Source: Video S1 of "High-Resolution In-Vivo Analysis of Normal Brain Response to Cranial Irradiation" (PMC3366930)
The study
The authors replace the bone marrow of mice with fluorescent donor marrow, irradiate the normal brain through a glass window in the right frontal skull, and use two-photon microscopy in the living, anaesthetised animal to follow bone marrow derived cells (BMDCs).

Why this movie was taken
It is a time-lapse recording through the window, made to show what live imaging can capture of BMDCs and their relation to vessels. Green is BMDCs (GFP donor marrow, so blood cells made from that marrow can also be green); blue is CD31, an endothelial marker, labelled by intravenous APC-tagged antibody about ten minutes before imaging. Single panel, 10× magnification, 40 frames. The caption gives a 150 msec time window and the methods 150 msec continual loops; the frame interval is unclear and no clock or scale bar is visible. Mouse strain, radiation dose and time after irradiation are not stated for this movie.

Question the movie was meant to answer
Where are the green cells relative to the blue-labelled vessels, and what, if anything, changes in their position over the recording?

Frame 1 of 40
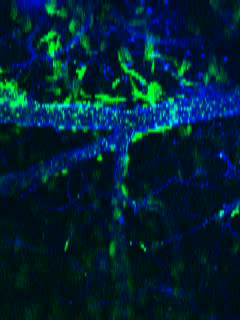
Donor marrow has rebuilt this mouse's blood system, so GFP marks both circulating blood cells and any marrow-derived cells that have left the vessels. Beneath the cranial window, CD31 antibody given intravenously outlines a broad trunk, two branches joining it and a sparse network of fine, probably capillary-sized vessels. The trunk's width suggests a surface vessel, perhaps a vein, though CD31 cannot separate vein from artery. Normally blood cells are carried through the lumen while the blood-brain barrier keeps most of them out of the tissue; in other studies, irradiation draws marrow-derived myeloid cells into the brain, often to perivascular sites. The recording can test which GFP cells travel with the blood and which hold their place.

At this moment the GFP cells fall into two populations. Large, elongated or branched cells crowd one side of the trunk, and others lie flattened along its wall, at the branch point and down the descending branch, a shape and position that fit perivascular or meningeal macrophages, although GFP proves only marrow origin. Inside the trunk, fine GFP speckle mixes with the CD31 signal, probably blood cells caught in passage by the scan, though detector noise may contribute. The tissue beyond the branches holds few bright cells. One frame cannot show movement, and projected depth could make cells above or below a vessel appear to touch it.

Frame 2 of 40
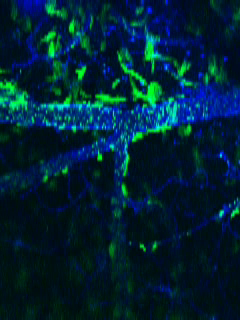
The GFP population begins to separate by behaviour: the large cells stay put while the signal in the blood is replaced. The elongated and branched cells beside the trunk, and those flattened along its wall and at the branch point, keep their positions and outlines, as expected of cells lodged in or against tissue rather than carried by flow. Within the trunk and its branches the fine GFP speckle forms a new pattern, which fits fast-moving blood cells being sampled afresh, though noise would also reshuffle it.

In the sparse tissue beyond the branches, a small rod-shaped GFP body has disappeared, and another has brightened beside one that stayed, in line with a fine CD31-positive vessel. These are probably blood cells passing through or pausing in capillaries. However, several fine vessels and dim cells also change in clarity, so a slight focal shift, perhaps from breathing or pulsation, could explain them. No GFP cell is seen crossing a vessel wall.

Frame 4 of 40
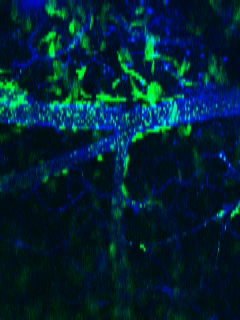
Blood cells are now probably passing through the capillaries while the extravascular-looking population stays lodged. The GFP body that brightened in line with a fine vessel at frame 2 is already gone in frame 3 and stays absent, while its close neighbour keeps its place and brightness. That contrast favours a cell swept away by flow over the focal shift I raised earlier. The neighbour is either a cell plugged or adhering in the capillary, or one resident beside it.

Other fine vessels carry brief, thin streaks along their length. One, on a small branch of the vessel at the far side, appears in frame 3 and lies slightly farther along in frame 4. A moving cell drawn out by the scan would look like this, but two successive cells could too, so flow direction remains uncertain.

The large cells beside the trunk and those lining its branch point hold position and shape, and the trunk's speckle is again replaced. No cell visibly leaves a vessel.

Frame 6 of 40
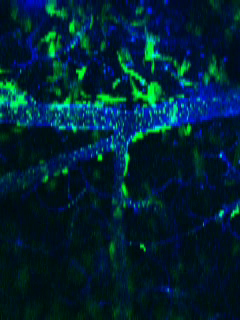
Flow continues through the fine vessels while the lodged cells stay put. The streak I followed on the far-side branch is gone by frame 6, as a cell carried onward would be. Meanwhile, spots appear along a curved capillary below the oblique branch, and the short vessel leaving the descending branch carries a row of nearly evenly spaced dots that differs in each frame. Such a row could be several blood cells in single file, or one cell caught repeatedly by successive scan lines, so neither cell number nor direction can be read from it.

Within the trunk the speckle is replaced again, but one elongated patch of GFP overlapping CD31 near the branch point persists, dimming slightly. It is probably a cell adhering to the wall, or one lying above or below it. The CD31 signal fills the lumen as well as the edges, perhaps because of unbound antibody, labelled platelets and leukocytes, or endothelium above and below. The large cells beside the trunk neither migrate nor visibly change shape.

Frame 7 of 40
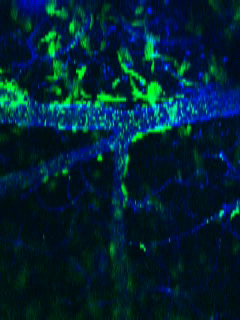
Blood cell supply to the small vessels looks uneven from moment to moment, while the lodged cells are unaffected. In the oblique branch the GFP speckle thins out although its CD31 signal remains, and the GFP cells dotted along its wall keep their place and brightness. A focal shift should have altered those too, so this probably reflects fewer labelled cells in the branch during this scan. It also makes detector noise alone a weaker explanation for the speckle, though one frame is a small sample.

The spots on the curved capillary have gone and the dotted row in the short vessel has broken up, while new small spots appear along the far-side branch. They cannot be matched to earlier ones, so direction stays open.

The patch overlapping the trunk persists without clear further dimming, so its earlier fading was probably just fluctuation. The branched and wall-lining cells neither move nor extend.

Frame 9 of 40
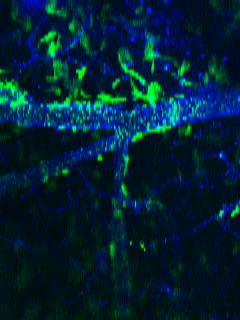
Labelled blood cells return to the oblique branch, so its thinning at frame 7 was a brief dip in their number rather than a lasting loss of flow. Speckle refills the branch in frame 8. The bright GFP spot at its mouth there is a cell that sits against the wall in every frame so far, and passing blood only makes it look larger. By frame 9 speckle reaches the trunk as closely spaced, slanted streaks, probably moving cells. Speckle is drawn out in nearly the same way in the trunk, whatever the vessel's course, so the slant owes much to the scan and cannot give flow direction.

A small GFP spot brightens in frame 9 on the descending-branch side of the persistent cell, opposite the place where a body vanished after frame 2. It was bright in frame 1 and only dim in between, and the persistent cell itself dims a little as the spot brightens. A stationary cell shifting slightly in focus explains this better than a new arrival. The body that vanished after frame 2 has not come back, so it can still be read as a cell carried off by flow.

The patch overlapping the trunk persists, and the wall-lining and branched cells stay lodged.

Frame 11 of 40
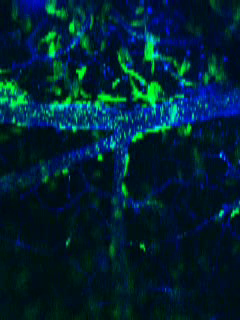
Labelled blood cells probably keep passing through the capillary network in irregular bursts, while a few small cells near them stay in place. The spot on the descending-branch side of the persistent cell stays bright through frame 10, then falls back in frame 11 to the faint level it had before frame 9. The persistent cell dims slightly while the spot is bright and recovers when it fades, so a stationary cell moving a little in depth remains the better reading. On the persistent cell's other side, a body appears only in frame 10, where one was seen in frame 2. Its single-frame appearance fits a blood cell passing or pausing briefly in the capillary.

In frame 11 a rod-shaped GFP body appears on the other side of the descending branch, at the very site the rod occupied in frame 1 and along a path that carried a thin streak in frame 3. Repeated use of one site suggests a capillary where labelled cells slow down. A thin streak also marks a capillary below the oblique branch. Slight depth motion may contribute elsewhere, because a cell beside the lower descending branch dims in the same frame.

Speckle at the branch mouth is redrawn, as expected if flow keeps replacing cells. The branched and wall-lining cells and the trunk patch remain lodged, with no visible crossing.

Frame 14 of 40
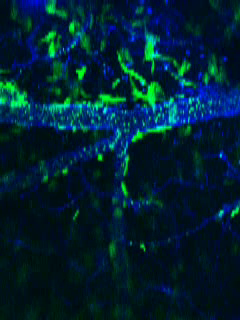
A small rod-shaped GFP cell probably makes a stop-and-go passage through a capillary. The body seen in frame 11, at the site the rod held in frame 1, is gone in frame 12, when a similar rod lies nearer the oblique branch on the same faint vessel path and stays there through frame 14. If it is one cell, it jumped once and then lodged. Its elongated shape fits a leukocyte squeezed in a narrow lumen, but two cells at separate sites would look the same.

Along the capillary beyond the persistent cell, two faint dots sit well apart in frame 14, probably separate blood cells or one cell caught twice. The upper descending branch fills with GFP speckle in frame 13 and stays well supplied near its top, another fluctuation in labelled-cell supply. A cell just outside the trunk wall dims in frame 14, perhaps from slight depth motion. The branched and wall-lining cells keep their places, and none visibly crosses a wall.

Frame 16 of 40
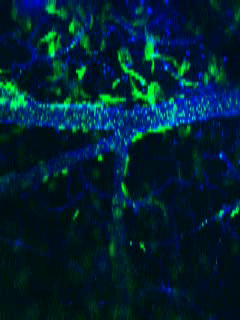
Labelled-cell traffic redistributes among the small vessels while the lodged cells stay put. In the capillary beyond the persistent cell, the two faint dots of frame 14 give way to brighter spots on the far-side stretch in frames 15 and 16. Blood cells may have moved toward that end, or a new group may have entered from it, so the direction remains open. The capillary's stretch nearer the persistent cell also loses CD31 clarity, while a curved vessel near the descending branch becomes easier to see, so a small depth shift may contribute.

The rod near the oblique branch holds its place through frame 16, as does the small spot beside the persistent cell, which brightens again. If both lie inside capillaries, they are probably arrested rather than flowing, although resident cells beside the vessels would look the same. Speckle thins in the upper descending branch and the oblique branch by frame 16, another irregular dip in supply. The branched and wall-lining cells show no migration or visible crossing.

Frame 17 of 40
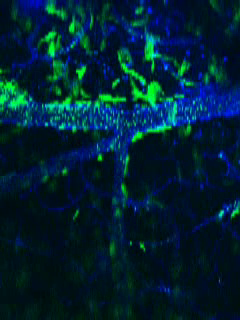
The labelled cells clear from the far-side stretch of the capillary beyond the persistent cell. The dots confined there in frames 15 and 16 are gone, while the CD31 line beneath them stays continuous. The vessel has therefore not left focus, which favours cells being carried off by flow. The capillary's stretch nearer the persistent cell regains a faint, beaded signal. That may be a new group of cells or a small return in depth, so direction is still open.

A thin streak below the far-side vessel also vanishes while another appears a short way beyond it. This could be one fast cell or two successive ones.

Within the trunk the speckle is redrawn, but the patch overlapping it stays in place and stands out more clearly, as expected of an adherent or overlying cell. The rod, the persistent cell and its neighbouring spot stay arrested. The branched and wall-lining cells keep their outlines, and none visibly crosses the wall.

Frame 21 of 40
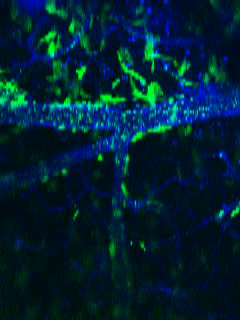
Perfusion of the small vessels continues in intermittent bursts, while the lodged cells hold their sites. Below the far-side vessel, thin GFP streaks appear along nearly the same path in frames 17, 18 and 20, but are absent in 19 and 21. Repeated use of one line fits successive blood cells passing through a capillary whose CD31 signal is too faint to trace, though their direction cannot be read.

The capillary beyond the persistent cell carries single GFP spots at changing places in frames 18 to 20 and is almost empty by frame 21. Its CD31 line also fades there, so a small depth change may contribute alongside flow. The rod near the oblique branch, the persistent cell and the spot beside it stay in place, and the rod and spot keep nearly their earlier brightness. That steadiness sets them apart from the passing cells and fits arrest or residence.

The patch overlapping the trunk fluctuates in outline and is narrower in frame 21, perhaps because passing cells and slight motion alter its signal. The branched and wall-lining cells show no migration or visible crossing.

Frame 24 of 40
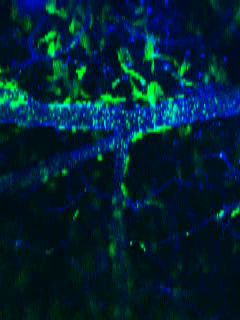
Labelled blood cells still reach the capillaries in brief, irregular groups. In the capillary beyond the persistent cell, nearly empty at frame 21, small GFP spots appear on the far-side stretch in frame 23. By frame 24 one compact spot lies slightly nearer the persistent cell. That could be a cell travelling inward along the vessel, but separate cells caught in successive scans would look the same, so this is only a weak hint of direction. A long, thin streak below the far-side vessel is seen only in frame 23, as expected of a fast cell drawn out by the scan.

The trunk patch broadens again in frames 22 and 23, so its narrowing at frame 21 was fluctuation rather than detachment or a change of cell shape. The rod and the spot beside the persistent cell also remain at steady brightness, supporting arrest or residence. The branched and wall-lining cells hold their outlines through all this renewal of the blood signal, with no visible crossing.

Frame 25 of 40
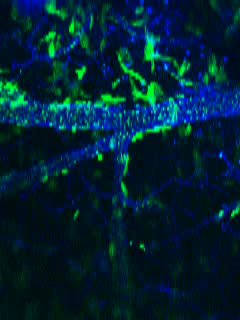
Blood cells keep turning over in the vessels while the lodged cells hold still. The compact GFP spot in the capillary beyond the persistent cell is gone one frame later, with nothing farther inward to continue it, so the weak hint of inward travel gains no support. The far-side part of that capillary's CD31 line is slightly weaker, so a small depth change could have helped to hide the spot.

At the mouth of the oblique branch, a compact body positive for both signals stands out from the speckle. It is a GFP cell that has held this place since the start, probably on or against the vessel wall and seen together with the CD31-labelled lumen. It looks larger in this frame, as it did in frame 8, most likely because labelled blood passes over or beside it. It is therefore a lodged cell, not one slowing or rolling as it arrives. Bright speckle also crowds the descending branch beside its wall-lining cell, another short rise in labelled-cell supply.

The trunk patch fluctuates within its earlier range. The rod, the persistent cell and the branched and wall-lining cells keep their sites, with no visible crossing.

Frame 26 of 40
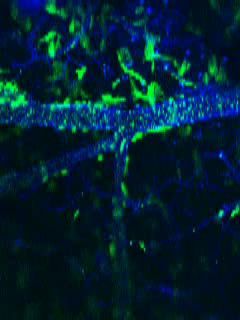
A GFP-positive blood cell probably passes through the junction where the branches meet the trunk, while the lodged cells stay put. A bright streak lies just inside the top of the descending branch, aligned with that vessel, where no such streak was present one frame earlier. It is probably a labelled cell drawn out by the scan, and a single frame does not show which way blood flows. The compact cell at the oblique branch's mouth is still in place. Speckle around it is redrawn, so it looks smaller than at frame 25, but it has not detached.

A GFP spot reappears in the capillary beyond the persistent cell, slightly nearer the far-side vessel than the spot of frame 24. The capillary's CD31 line has hardly changed since frame 25. The new spot is therefore probably another blood cell, or the earlier one displaced toward the far side, and the positions give no consistent direction of flow. The rod, the persistent cell with its neighbouring spot, and the branched and wall-lining cells keep their sites, with no visible crossing.

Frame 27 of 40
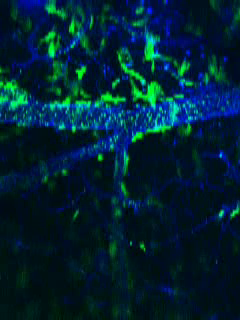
The blood cell at the top of the descending branch has probably been carried away: the bright streak just inside its mouth is gone one frame later, which argues against arrest there. Fainter elongated signal lies lower in the same branch, but nothing links it to that streak, so it cannot show whether blood leaves or enters the trunk here. The diffuse speckle at the oblique branch's mouth has also broken into scattered spots reaching along its lumen, and the trunk's pattern is redrawn, as expected of ongoing flow.

A cell just outside the trunk wall, beyond the long wall-lining cell, brightens without moving, while the rod near the oblique branch looks thinner. These are more likely small depth changes than cells arriving or changing shape. The trunk patch stays in place, sharply outlined against renewed speckle. The large branched cells, wall-lining cells and persistent cell with its neighbouring spot remain lodged, and none visibly crosses a vessel wall.

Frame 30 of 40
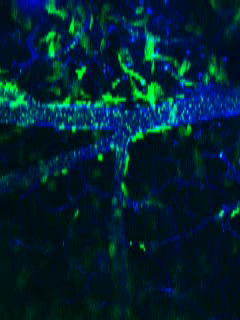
Blood keeps flowing past cells that stay lodged, and the capillary bed now gives better evidence of where some of those cells sit. By frame 30 the CD31 line beyond the persistent cell is nearly continuous from the far-side vessel to close beside that cell, so the cell probably lies in or against this capillary. The line carries almost no GFP, as if few labelled cells are passing. Curved capillaries near the descending branch also become clearer, so a small depth shift is likelier than vessel growth or newly opened flow.

Below the far-side vessel, a small GFP spot that was already on the familiar path in frame 26 keeps the same place in frames 27 and 28. Fainter streaks replace it in 29, and the path is clear by 30. Holding one place for three frames fits a cell pausing briefly in a narrow capillary better than steady passage. GFP speckle increases in the outer oblique branch and in the descending branch, where a thin streak curves around the mouth, probably blood cells following the junction wall; direction remains unknown. The rod, the trunk patch and the branched and wall-lining cells hold position, with no visible crossing.

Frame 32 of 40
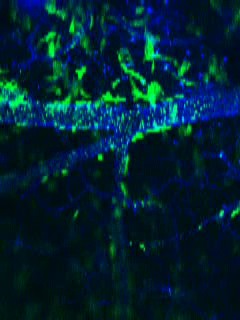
Blood flow brings another brief group of labelled cells into the capillary that reaches the persistent cell, while the lodged cells stay where they are. Its far-side stretch, almost empty of GFP at frame 30, carries several small spots in frame 31. In frame 32 the brightest spot is still at nearly the same place, with only faint dots closer to the persistent cell. A cell slowed or paused for two frames would look like this, as would two cells caught at one site. Unlike frames 23 and 24, this sequence shows no inward step, so the direction of flow stays open. The short vessel off the descending branch again shows a separated row of dots.

At the junction, the streak curving along the wall is gone by frame 31, as a passing cell would be. In frame 32 the speckle there forms steep streaks leaning in different directions. Blood turning between branch and trunk could contribute, but speckle is drawn out steeply in the trunk too, so scan timing is a large part of the pattern. The rod, trunk patch and branched and wall-lining cells neither migrate nor visibly cross a wall.

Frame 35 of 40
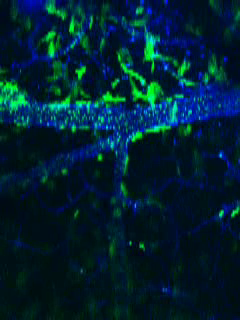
The latest group of labelled cells clears from the capillary leading to the persistent cell, which stays lodged with its neighbouring spot. The clear spot on the far-side stretch vanishes by frame 33, and the faint dots nearer the persistent cell are gone by frame 35. The far-side CD31 line is still distinct then, so there the vessel has emptied of labelled cells rather than left focus. The far-side spot cannot be followed inward, so the sequence adds nothing firm about direction.

Below the far-side vessel, a bright, thin streak appears only in frame 33, probably another fast passage along the familiar path. The dotted row in the short vessel thins to a few dots by frame 35. At the junction, the steep streaks give way to scattered speckle, so they were momentary patterns, while labelled cells again fill the oblique branch's mouth in frames 34 and 35. The trunk patch narrows in place, within its earlier fluctuation. The rod and the branched and wall-lining cells neither migrate nor visibly cross a wall.

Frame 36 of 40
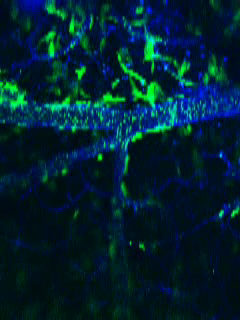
The moving blood signal at the junction becomes briefly ordered, while the lodged cells hold their sites. The scattered speckle of frame 35 gives way to steep, nearly parallel streaks where the branches meet the trunk, more uniform than those of frame 32. Several labelled cells following the same bend between branch and trunk would produce this. The scan draws out speckle steeply in every vessel, however, so part of the alignment is not flow and its direction cannot be read. Just inside the oblique branch, GFP gathers into a few distinct spots beside the compact cell that stays at its mouth, another short-lived change in how labelled cells are spaced.

The GFP cell cluster at the trunk's far end, opposite the trunk patch, looks slightly dimmer and overlaps the lumen less. It has dipped this much before without moving, so fluctuation in the blood signal or slight depth motion explains this better than cells detaching or changing shape.

The capillary reaching the persistent cell remains nearly empty of GFP. The trunk patch, the rod and the branched and wall-lining cells stay in place, with no visible crossing.

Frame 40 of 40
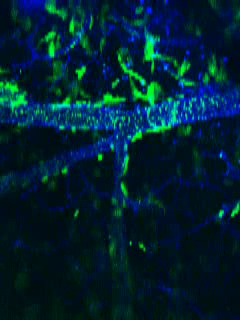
The recording ends with the same split it began with: blood cells turn over from frame to frame, while the large branched cells and the wall-lining cells hold their places. The rod, lodged since frame 12, and the persistent cell are also still there. Brief spots appear on a curved capillary below the oblique branch in frames 37 and 38, and small dots gather near the far-side vessel in 38. Both groups have cleared by frame 40, as intermittent passage would predict. The ordered streaks of frame 36 remain partly aligned at the junction through 39, then break up in 40.

In frame 40 a thin curved GFP line seems to join a large cell beside the trunk to the opposite wall-lining cell. It is hinted at in 37 but unclear in 38 and 39, so aligned blood cells or a process drifting into focus are likelier than growth.

No cell visibly crosses a wall. If frames are 150 msec apart, the movie lasts about six seconds, too short to rule out slow migration.

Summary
Transplanted marrow supplies this brain with two GFP-positive populations. One circulates inside CD31-labelled vessels, and the other is lodged on or beside them, probably mainly as perivascular or meningeal macrophages. Speckle in the trunk is replaced completely from one frame to the next and fluctuates about twice as much as steady GFP cells that are brighter, so moving blood cells explain most of it and detector noise only part. Small vessels receive labelled cells in irregular bursts: the oblique branch thins at frame 7 and refills by 9, and the capillary reaching the persistent cell carries spots at 6–7, 15–16, 23–24, 26 and 31–32, with nearly empty frames between. A rod-shaped cell seen at one site in frames 1 and 11 is replaced at frame 12 by a similar rod farther along the same path, which stays through 40. The branched and wall-lining cells hold position throughout, including a compact cell at the oblique branch's mouth. At 150 msec per frame the rod would lodge at about 1.7 seconds and the movie would end near 6, but the interval is unconfirmed.

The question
Partly answered. In this plane most bright GFP cells lie along the trunk, on its walls and at the branch point, with a crowd beside one side of it and only a few in the tissue beyond the branches (frame 1, unchanged in frame 40). Other GFP signal lies within the CD31-labelled lumens and is replaced between frames (compare 1, 9, 21 and 27). The lodged cells do not visibly migrate, and none is seen crossing a wall; brief changes in small vessels fit passing blood cells (frames 2–4, 16–17, 23–26). The study's z-stack (Video S2) shows the same vessels and the same large cells in matching places. There the patch overlapping the trunk recurs through many planes, as expected of a cell lying along the vessel wall rather than one passing in blood. CD31 signal filling the lumens still leaves inside, against and outside the wall hard to separate elsewhere. The short recording cannot exclude slow migration, and without an unirradiated comparison it cannot show an irradiation effect.

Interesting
First, large GFP cells crowd only one side of the trunk in every frame, but this depends on depth. In the z-stack's early planes many GFP cells fill the opposite side, around the descending branch; they fade from view toward the planes that match this movie, where the crowded side dominates. The movie therefore gives no evidence of one-sided recruitment. In undisturbed mice marrow contributes almost nothing to perivascular or leptomeningeal macrophages, whereas whole-body irradiation for chimera-making can bring marrow cells there (PMC10861620), and brain irradiation recruits marrow-derived myeloid cells from about one month (PMC4738790). Macrophage markers and unirradiated window controls would separate these causes.

Second, the rod from frame 12 and the persistent cell throughout each lie along a probable capillary path. The steady surroundings when the rod changes site favour a cell that moved and lodged over a focal shift, though two cells remain possible. In mouse cortex most individual capillary stalls last under 8 seconds (PMC10495839), so a stop of this length need not be abnormal. The persistent cell may instead be resident. My confidence is low to moderate. Dextran-labelled plasma, a neutrophil marker and longer recording would show whether flow stops there.

Third, streaks at the junction are most nearly parallel in frame 36, stay partly aligned to 39, then break up. Blood bending between branch and trunk could produce them, but similar order appears in other frames and the scan draws out speckle the same way in every vessel, so a regular flow rhythm is not shown. Faster line scans along each vessel, synchronised with the heartbeat, would test this and give flow direction.

